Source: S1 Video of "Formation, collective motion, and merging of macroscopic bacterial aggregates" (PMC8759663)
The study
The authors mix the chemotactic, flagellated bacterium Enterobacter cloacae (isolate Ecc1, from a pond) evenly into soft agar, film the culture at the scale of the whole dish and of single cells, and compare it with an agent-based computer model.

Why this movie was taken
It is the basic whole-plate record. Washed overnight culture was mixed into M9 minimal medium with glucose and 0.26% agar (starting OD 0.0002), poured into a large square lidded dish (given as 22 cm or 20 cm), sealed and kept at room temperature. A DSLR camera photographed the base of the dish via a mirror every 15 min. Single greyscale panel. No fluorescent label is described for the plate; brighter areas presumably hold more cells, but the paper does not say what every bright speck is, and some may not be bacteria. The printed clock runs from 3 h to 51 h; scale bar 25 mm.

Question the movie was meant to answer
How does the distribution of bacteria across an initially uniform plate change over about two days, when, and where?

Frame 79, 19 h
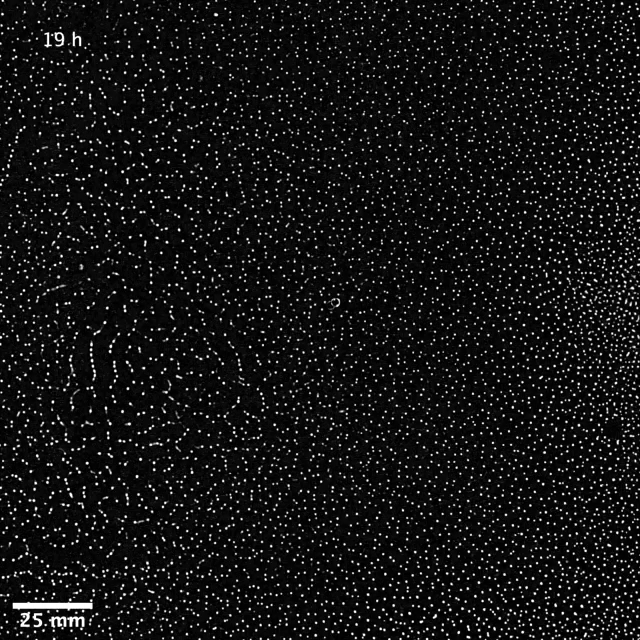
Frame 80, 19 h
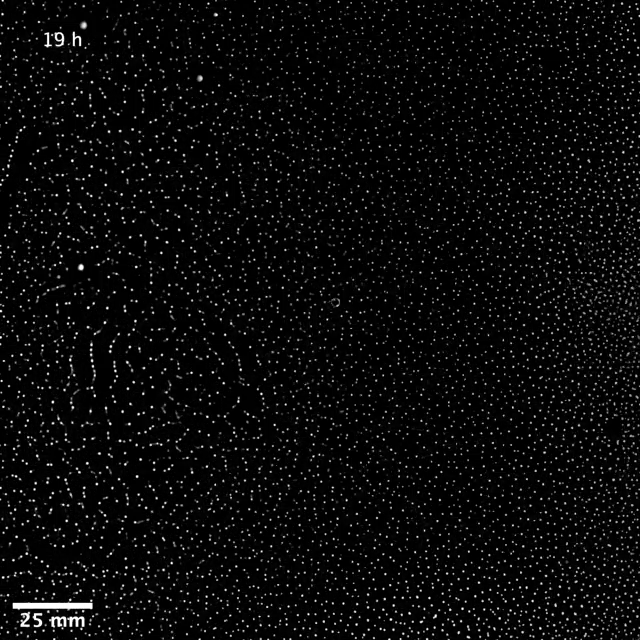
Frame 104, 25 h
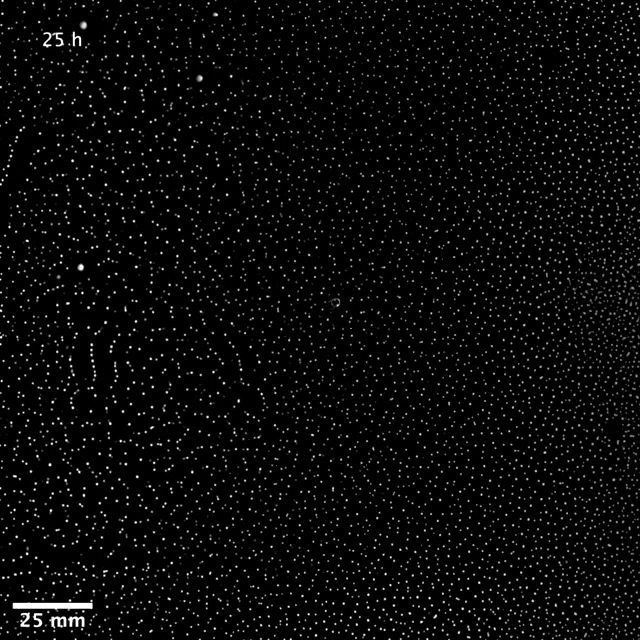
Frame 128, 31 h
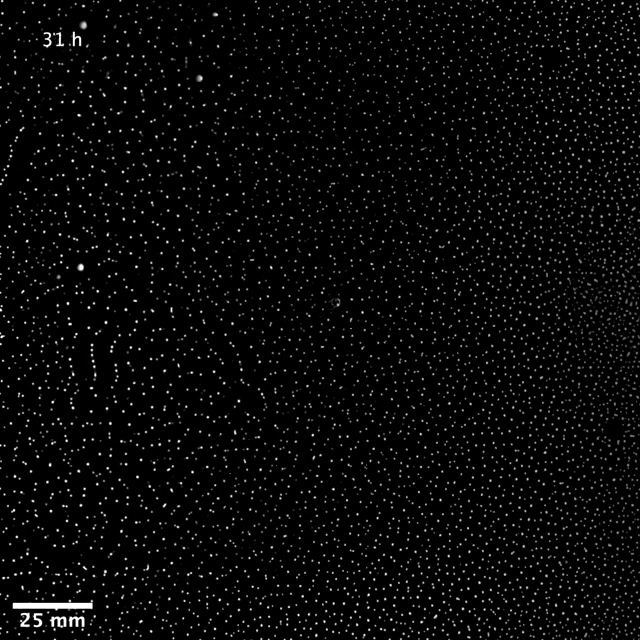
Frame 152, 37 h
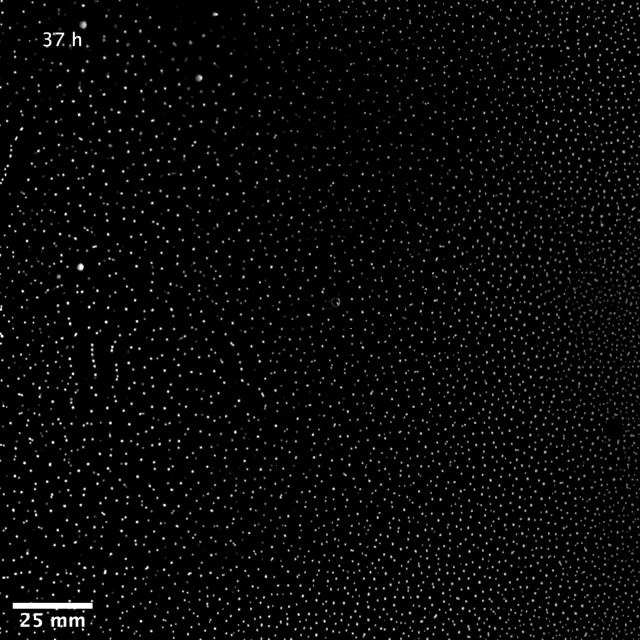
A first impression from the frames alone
Neighbouring clusters fuse where they are far apart but not where they are close together. From 19 to 37 h, pairs on the late side and toward the centre creep together at about 0.1 mm per hour, pass through doublets and become single brighter spots, as tracked in earlier notes. The more closely spaced early lattice scarcely changes. Simple attraction-driven coarsening would be expected to act faster at short distances. The difference suggests cells in early clusters are less motile or less responsive. Alternatively, a regular lattice may balance the pull from all sides, while irregular string-derived clusters have unbalanced neighbours (inference).

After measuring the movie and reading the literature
Bacterial clusters stay nearly still along one side
In one dish of Enterobacter cloacae, clusters on the left and centre creep together and fuse, while equally spaced clusters along the right margin and part of the bottom hardly move, and spacing, lattice regularity or cluster age alone does not explain it.

What could not be shown comes first. The frozen zone appears in one plate and in 0 of 2 independent replicates, which are visible only as windows of about 50 mm. No movie measures temperature, gel or single cells in the two zones, so the cause is untested.

The first reader saw clusters fusing on the late (left) side and in the centre but not in the tighter early lattice, and suggested either less motile cells or a balanced lattice.

The regional contrast is real. At the same initial gap of 1.2-1.6 mm, 251 of 592 left clusters end in a merge, against 4 of 363 near the right edge. Left pairs with 1.2-1.4 mm gaps close at about 0.05 mm/h; right pairs at 0.001 mm/h or less. Isolated right-edge clusters also move about eight times less, so the difference is in mobility, not only fusion. The tracker recovered 49 of 57 synthetic mergers on the right lattice and invented none in 58 static pairs; the right half follows camera drift.

The title's wording misleads. Closer pairs fuse more, as attraction predicts. Merging pairs close at about 0.06 mm/h, not 0.1. The freeze is neither sharp nor complete: a quarter to a third of right-side pairs under 1.2 mm still fuse, and the change is graded.

Lattice balance has a modest effect on the left, but the contrast survives matching on asymmetry and density, and a dense replicate window fuses. Age is harder to dismiss: young clusters show only a small fusion contrast, and the top-right corner slows with time. Yet right clusters already move about three times less when young; at roughly comparable later ages left clusters merge about eight to twelve times more, and late-forming right clusters merge rarely. The top and left margins are mobile, so it is not a general edge effect.

I infer an uncontrolled gradient across this plate, acting on gel or cells, which might also explain the earlier onset there. A distinct cell state is possible but not shown.

The paper reports merging and plots the dense side, but its six motility boxes end near 152 mm, short of the still margin beyond about 169 mm. I found no regional comparison in what I read; several figures remain unopened. Its 35% merging figure should therefore not be applied to the right margin. This is a modest finding: a clear spatial difference in one plate, most likely with a mundane cause.

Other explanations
1. Regular lattice balances the pull. For: the right is more symmetric (0.25 v 0.35); on the left merging rises with asymmetry (34% to 51%); partial correlation with mobility +0.15. So geometry has a modest real effect. Against as the sole cause: the contrast persists at matched asymmetry and density, and the dense S2 right panel merges 14% of 279 at 1.3-1.6 mm and moves 0.30 mm in 20 h. <5% as sole cause.
2. Age. For: mobility correlates with onset inside x>480 px (rho 0.59); the top-right corner slows with time; at young age the fusion contrast is small (right, frames 24-45: 8% of 108 and 0 of 113; left, frames 53-74: 15% of 62 and 3% of 77 for <1.3 and 1.3-1.6 mm). Against: mobility already differs at young age (0.04 v 0.118 mm), and at roughly comparable age (right about 16-22 h, left about 18-25 h) merging is 5% of 101 and 1% of 100 right v 42% of 72 and 12% of 121 left. About 5-10% as sole cause.
3. Intrinsic cell state (less motile, less exchange). Compatible, untested; about 20%.
4. General edge effect. Against: top strip 0.35 mm (n=110) and left strip 0.31 mm (n=191) are mobile; right edge 0.035 (n=548) and bottom at x 320-480 px 0.028 (n=79) are not. <5%.
5. Tracking, codec or resolution artefact: about 3%.

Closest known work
PMC8759663 (source; large parts read): same plate; reports merging, attraction and a density-dependent motility switch, pooled over six boxes, and cites E. coli aggregates as mostly stationary. Left as new: mobile and nearly immobile zones within one plate, at matched spacing. PMC6098138 (opened, passages read): E. cloacae aggregates spreading from an inoculation site, multifractal positions; no merging rates in the passages read. PMC6448878 (abstract opening only): swarm-band speed differs between wild strains; not aggregates. Other searches (27, 28, 33, 35) gave nothing closer.

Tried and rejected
Rejected as sole cause: gap, asymmetry, local density, brightness, age, general edge effect, codec freezing. Limits: the onset map is tile-based and coarse; merges are inferred from track endings, and 9-11% of tracks in columns 2-4 are scored as fading; S2 positions are whole-pixel (0.125 mm), and its left panel has only 7 spots at 1.3-1.6 mm. One of three debris markers did not follow global drift. Checks gave no output; 14 was rerun as 17. A check's unshuffled cross-validation was replaced in a check.

